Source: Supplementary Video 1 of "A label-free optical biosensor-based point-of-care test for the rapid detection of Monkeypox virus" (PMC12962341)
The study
The authors develop PD-IRIS, an interferometric imaging method that images single unlabelled virus particles on a silicon/silicon dioxide chip using two LED colours (410 and 660 nm) and a colour camera, and test it on heat-inactivated Monkeypox virus (MPXV). No cells are filmed.

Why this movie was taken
It accompanies the real-time binding measurements. MPXV premixed with an anti-A29 monoclonal antibody flows back and forth over the chip for about 1 h. Top row, "Positive Spot": protein G, which binds the antibody. Bottom row, "Negative Spot": streptavidin control. Left, processed camera images of each round spot; particles appear as white dots without any dye, and the small circles probably mark software-detected particles (not stated). Right, plots of particle density (particles/mm²) against time (min). Images are taken at about 15-16 frames per second and averaged every 30 s for each data point. Virus concentration for this movie and spatial scale are not given.

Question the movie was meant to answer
How does the number of detected particles on each spot behave during incubation, and do the two spots differ?

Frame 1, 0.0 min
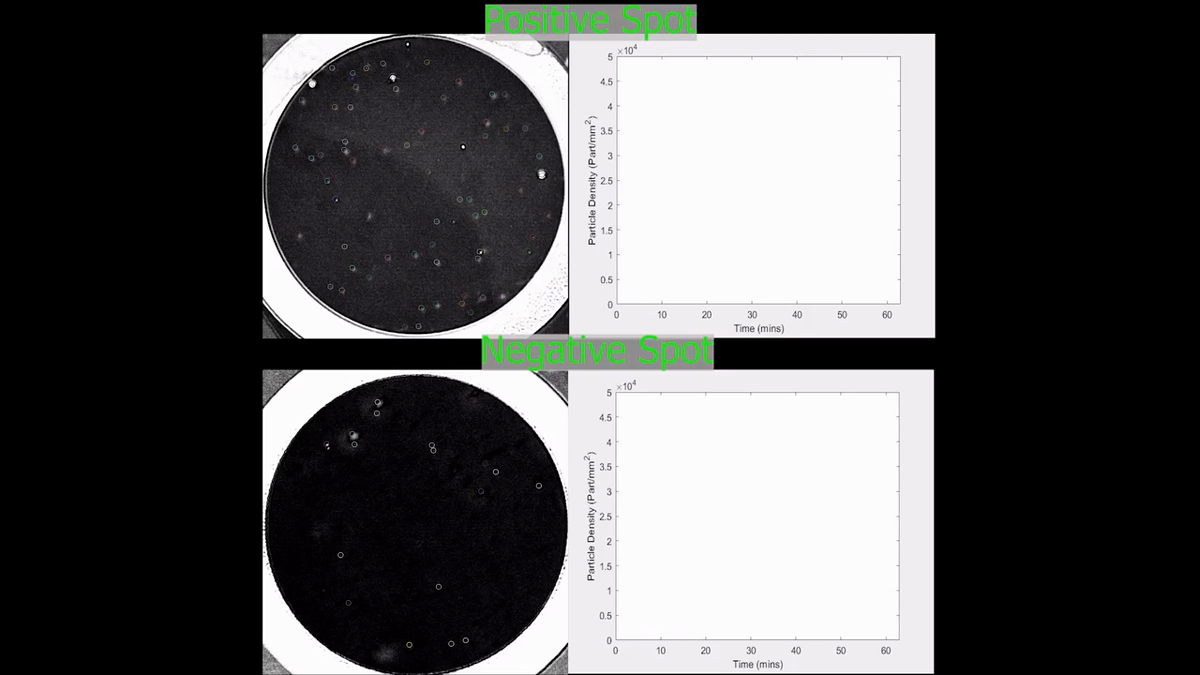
Heat-inactivated Monkeypox virions, unable to infect, are being offered two protein surfaces in a cell-free binding assay. From other work, A29 is a membrane protein of the mature poxvirus particle, the counterpart of vaccinia A27, which helps virions attach to heparan sulfate on host cells. Here it serves as a handle: anti-A29 antibodies bind it and leave their Fc regions facing outward, where protein G on the positive spot can grip them. A virion carrying several antibodies could be held at many points and so release very slowly, although unbound antibody would probably compete for the same protein G. Streptavidin binds biotin rather than Fc, so the negative spot reports nonspecific sticking. Virions are visible without dye because each one perturbs the light reflected from the layered chip.

Both density plots are still empty, so no binding has yet been charted. The protein G spot nevertheless already carries several dozen circled candidates, against roughly fifteen on streptavidin, plus a few large bright bodies on the positive spot that are probably aggregates or debris. One image cannot tell early captured virus from particles left by spotting or false detections, especially as the positive spot has a brighter, grainier background. Specific capture should appear as accumulation on protein G that streptavidin does not match.

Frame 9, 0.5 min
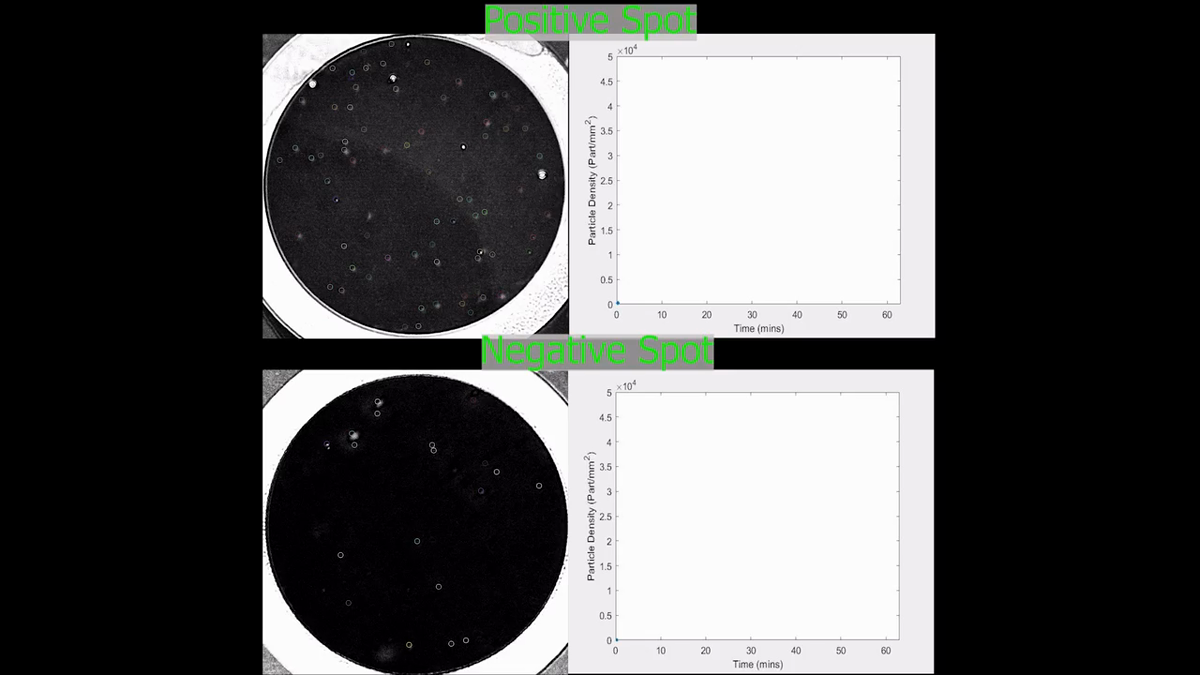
Capture has barely begun: about five new circled candidates appear on the protein G spot, scattered rather than clustered, and one or two on streptavidin. The first charted densities lie almost on zero for both spots. A handful of additions is too few to separate antibody-mediated capture from chance sticking or detection noise.

Nearly all the earlier candidates, and the large bright bodies, hold their positions, so they are fixed to the surface rather than drifting past in the flow. Because dozens of circles coexist with a near-zero reading, the plot probably counts gains over a starting baseline, which would make most of those first candidates pre-existing features rather than early captured virus; without a spatial scale I can't confirm this.

A slow start is plausible. Poxvirus particles are a few hundred nanometres long and diffuse slowly, so few would reach the surface in half a minute, and the sample may only just be arriving.

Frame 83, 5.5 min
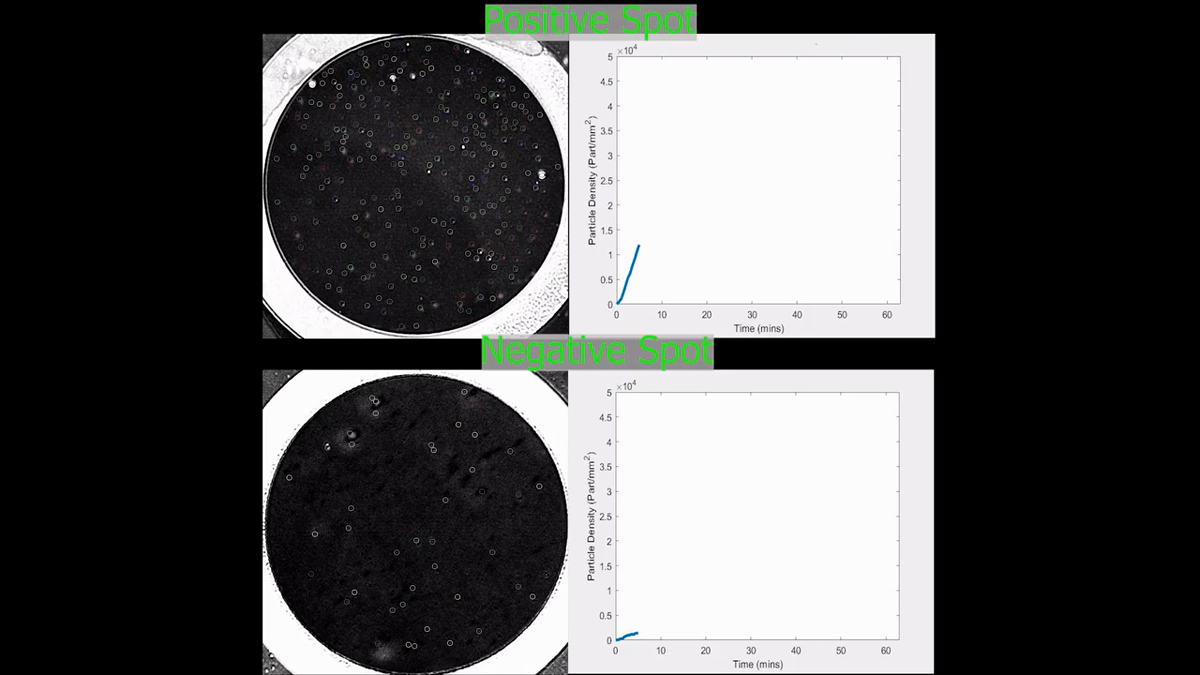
Antibody-coated virions are now accumulating on protein G much faster than on streptavidin, the pattern expected if Fc binding is holding them. After a lag of about a minute, consistent with sample arrival, the protein G spot gains roughly 2,500 particles/mm² per minute and reaches about 12,000. Streptavidin reaches only about 1,400, with most of that gained by 3 min.

The near-straight rise, with no bend yet, suggests that free protein G sites are not yet limiting and that release is small compared with capture. The rate is probably set by virion delivery or by the chance that an arriving virion binds, which this curve alone can't separate.

On streptavidin, some candidates appear and later vanish, fitting weak, reversible sticking, but its background also turned grainier, so detection flicker could contribute. Newly circled candidates on the two spots differ roughly as the plotted densities do, which supports the earlier guess that starting features are subtracted.

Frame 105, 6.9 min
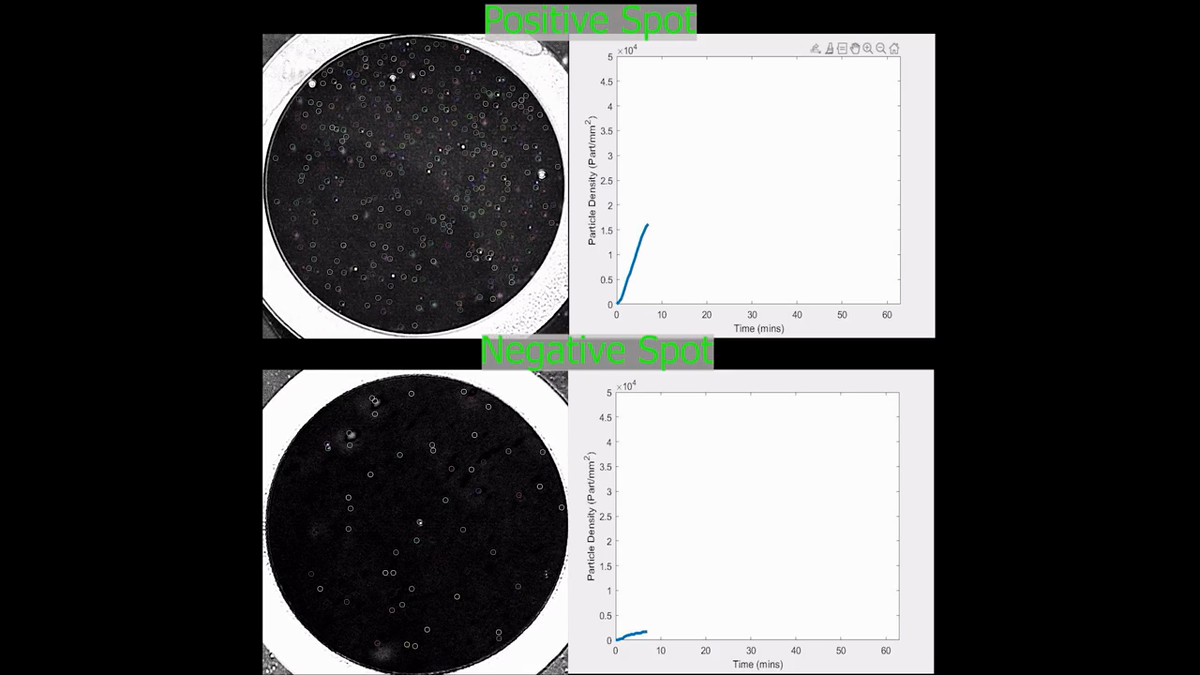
Protein G is still capturing antibody-coated virions, though perhaps slightly more slowly. Its density climbs from about 12,000 to 16,000 particles/mm² over roughly two minutes on the plot's clock, and the newest points bend gently away from the straight rise. Filling of protein G by virions and free antibody could begin to slow capture this way, but so could a change in virion delivery as the flow moves back and forth. Captured particles still sit well apart, so physical crowding is unlikely, and a few points can't establish a trend.

Streptavidin gains only about 300, to roughly 1,700, through turnover: several candidates that had stayed in place vanish while others appear, including one bright particle near the spot's centre. Its grainy background cleared early, yet most candidates remained, so noise probably wasn't producing most of them. That favours weak, reversible sticking, although particles near the detection threshold could still drop out.

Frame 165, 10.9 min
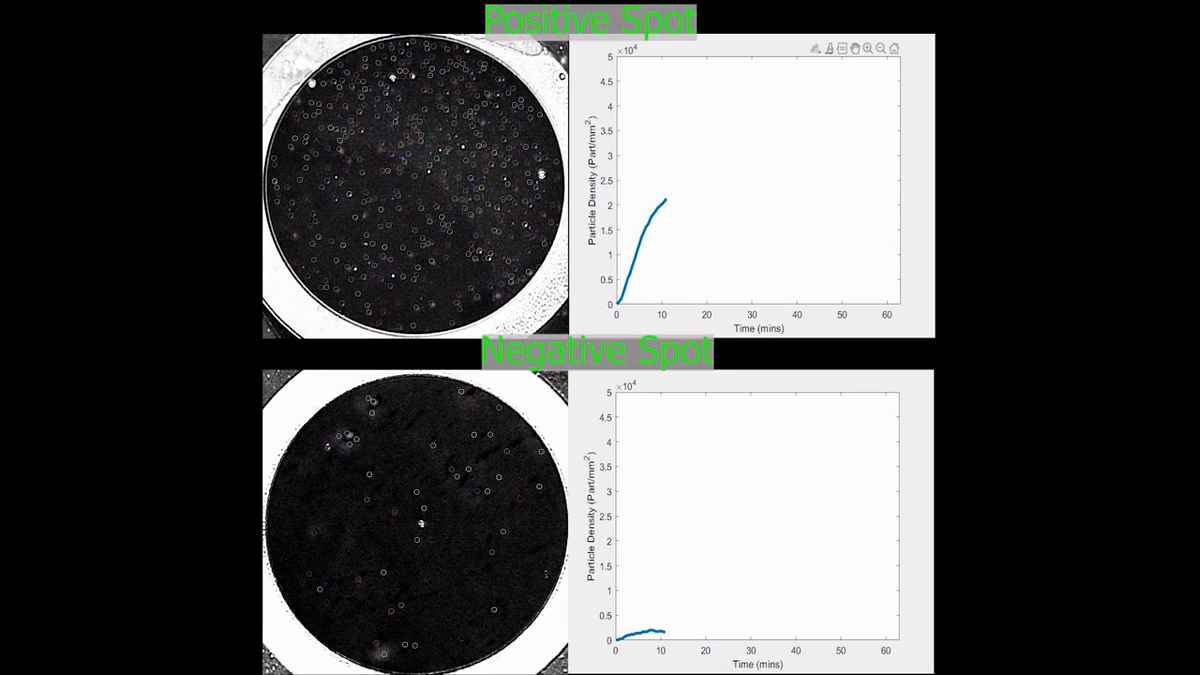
Protein G is still capturing antibody-coated virions, but the slowing is now clear: its density rises from about 16,000 to 21,000 particles/mm², at roughly 1,250 per minute, half the early rate. New circles keep appearing, but roughly one in seven of those already circled has gone four minutes later, whereas almost none vanished during the first minutes. Loss therefore contributes to the slowing alongside any fall in capture. Most captured particles do hold their positions, as expected if several antibodies tether each virion; the others may be weakly held, or faint enough for detection to lose them.

Streptavidin peaks near 2,000 at about 8 min, then slips to about 1,600 as old candidates disappear faster than new ones settle. This net loss strengthens the case for weak, reversible sticking, though it amounts to only a few particles. A large body, probably a bubble or debris, briefly crossed its edge late on, after the decline began, so it can't explain the start of the loss.

Free antibody and virions may be filling protein G. Because streptavidin also stopped gaining, a shared fall in virion delivery, through depletion or changing flow, is equally plausible. The gap between the surfaces has widened to about thirteenfold, favouring specific capture.

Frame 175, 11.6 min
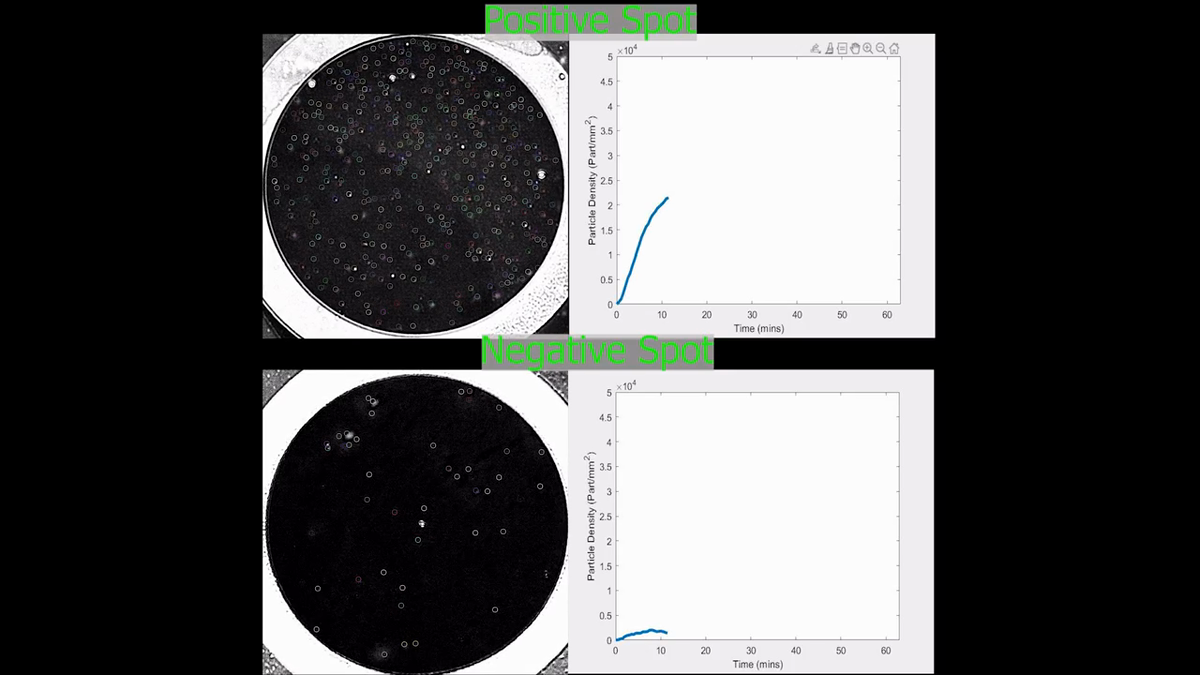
Protein G is still gaining virions, but only slowly: its density rises by roughly 500, to about 21,500 particles/mm². Nearly all its circled particles keep their positions, which fits stable tethering through several antibodies, with new captures slightly outnumbering any losses. The interval is too short to tell whether the rate has fallen further.

Streptavidin keeps exchanging its few particles. About half a dozen candidates disappear, including a neighbouring pair in the upper part of the spot, while about four appear at new sites, and the density drifts down to about 1,500. These arrivals suggest that particles are still reaching the surface, so delivery probably hasn't stopped, although it may have weakened. Weak sticking can level off under steady delivery once release matches arrival, so streptavidin's plateau is weaker evidence for depletion than I suggested earlier. Its background also became darker and smoother, so some faint losses could be detection changes rather than release.

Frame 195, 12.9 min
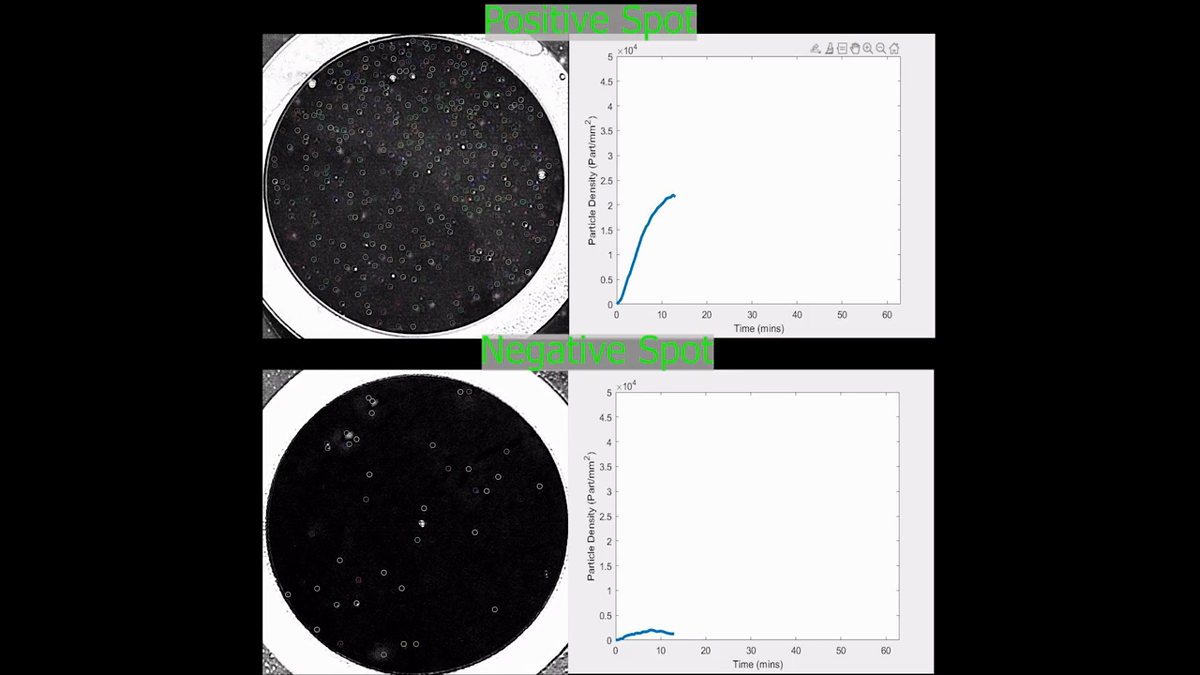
Protein G has nearly stopped gaining virions: its density rises by only about 400, to roughly 22,000 particles/mm², a small fraction of the early rate. Exchange has not stopped, however. About as many circled particles disappear as appear, so the stall looks like a near balance between arrival and loss rather than an end to capture, although detection dropouts inflate both. Most captured particles stay in place. Fewer captures, through free antibody filling Fc-binding sites or weaker delivery during a change in flow, could have tipped this balance, and so could more frequent release. The spot's background turns hazier only at the very end, after the curve had flattened, so hidden faint particles don't explain the stall.

On streptavidin, several candidates drop out one after another and the density falls to about 1,300, widening the gap to around seventeenfold. About five new candidates then appear close together in time in the lower left part of the spot, two of them with a clear bright dot, so at least those are probably real particles. They argue against complete depletion of the sample, but having only just appeared, they could still be brief contacts.

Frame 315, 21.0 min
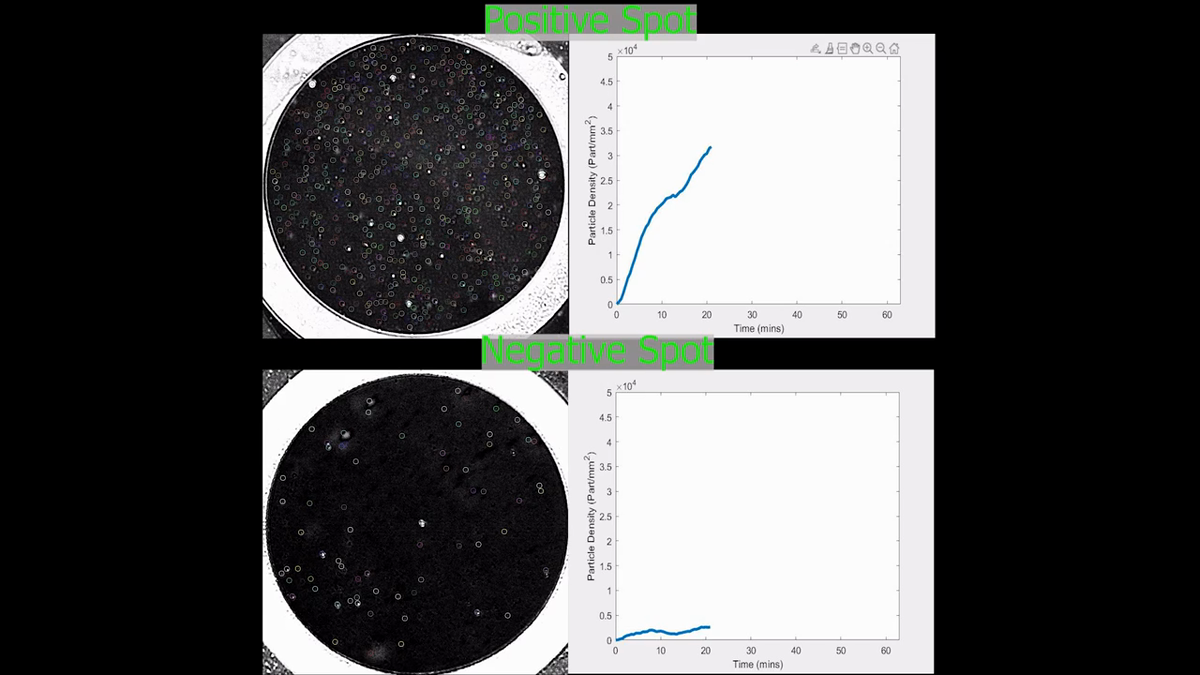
Protein G has resumed capturing antibody-coated virions, so its earlier stall was not saturation. Its density starts climbing again just after 13 min and goes from roughly 22,000 to 31,500 particles/mm², at about 1,250 per minute, half the initial rate. Irreversible filling of Fc-binding sites by free antibody can't by itself explain a pause followed by recovery. New circles again clearly outnumber lost ones, and the brightest particles stay almost without exception while fainter circled ones come and go.

Streptavidin recovers over much the same period, doubling to about 2,600 before levelling off at about 19 min. A shared rise in virion delivery, perhaps from the back-and-forth flow, is the simplest explanation, and it argues against sample depletion. Protein G's background brightened abruptly just as its climb began, so a change in imaging could also contribute. Bright bodies, probably aggregates or debris, also settle on both spots, showing that material is arriving.

Streptavidin still loses some older candidates while many new ones gather toward its lower left edge, which suggests uneven delivery or sticking. The ratio narrows to about twelvefold, but protein G gained roughly seven times more particles, so specific capture still dominates.

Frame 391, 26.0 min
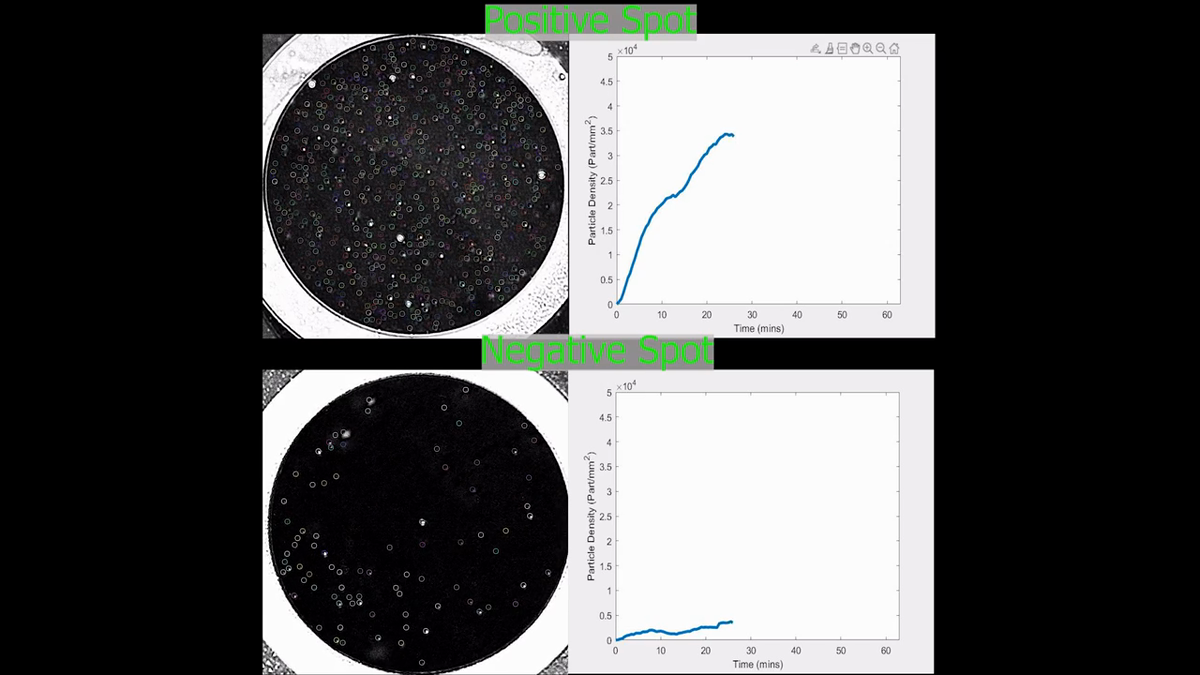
Protein G keeps capturing antibody-coated virions until about 24 min, then stalls again: its density rises from 31,500 to about 34,300 particles/mm² and then stays level, dipping slightly. Circled particles still come and go during the stall, but new ones appear more slowly than before and only about match those lost, so fewer captures are likelier than mass release. The earlier stall reversed, so this one need not be saturation.

Streptavidin behaves differently. It stays near 2,600 until about 22.5 min, jumps to roughly 3,400 within a minute, and reaches about 3,600. New candidates appear almost together along its left and lower left side, and most are still there at 26 min, so they are not all brief contacts. The jump begins as the background turns darker and smoother, but the grain briefly returns at about 23.6 min without removing these candidates or lowering the density. Background grain alone therefore doesn't explain them; a local burst of arrivals is plausible, though a change in detection at that moment can't be excluded.

Because protein G shows no matching jump, the shared change in delivery I favoured earlier cannot explain this interval alone. The ratio narrows to about nine- or tenfold, still favouring specific capture.

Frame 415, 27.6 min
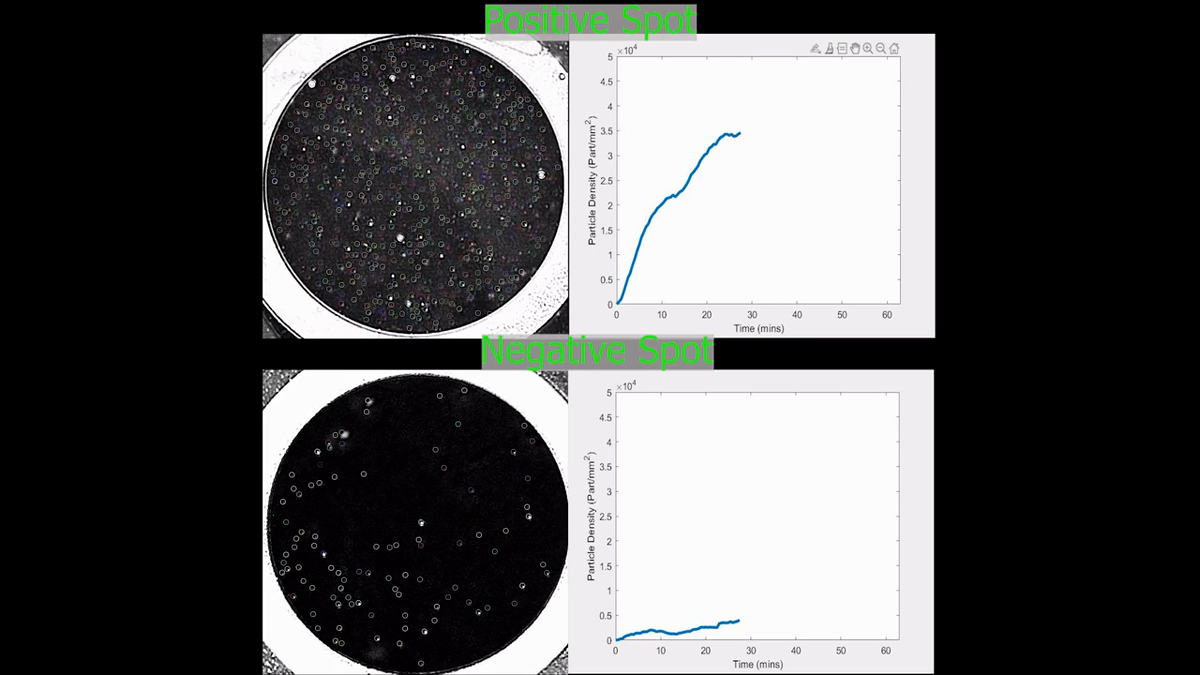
Protein G is only beginning to leave its stall: its density dips until about 26 min, then edges up to about 34,500 particles/mm², a few hundred above its 24 min level. That final uptick slightly exceeds the recent wobble, so capture may be resuming. Most circled particles stay put, while some are replaced.

Streptavidin gains a similar number, rising from about 3,600 to 3,900-4,000, mostly in the last minute. New candidates appear at its upper left and in a short row near the centre, while most older ones remain. If these are virions, some are still reaching the chip, so complete depletion is unlikely. Protein G's lost advantage in net gain could reflect fewer captures there, perhaps through Fc-site occupancy, or losses that now rival its captures. Its background turned hazier only from about 26.5 min, briefly and then again at the end, so haze can't explain the stall's start.

Similar gains on both surfaces add no new evidence of specific capture; that still rests on the accumulated, roughly ninefold difference. The persistence of many streptavidin candidates also means nonspecific sticking isn't all brief, as my early notes implied.

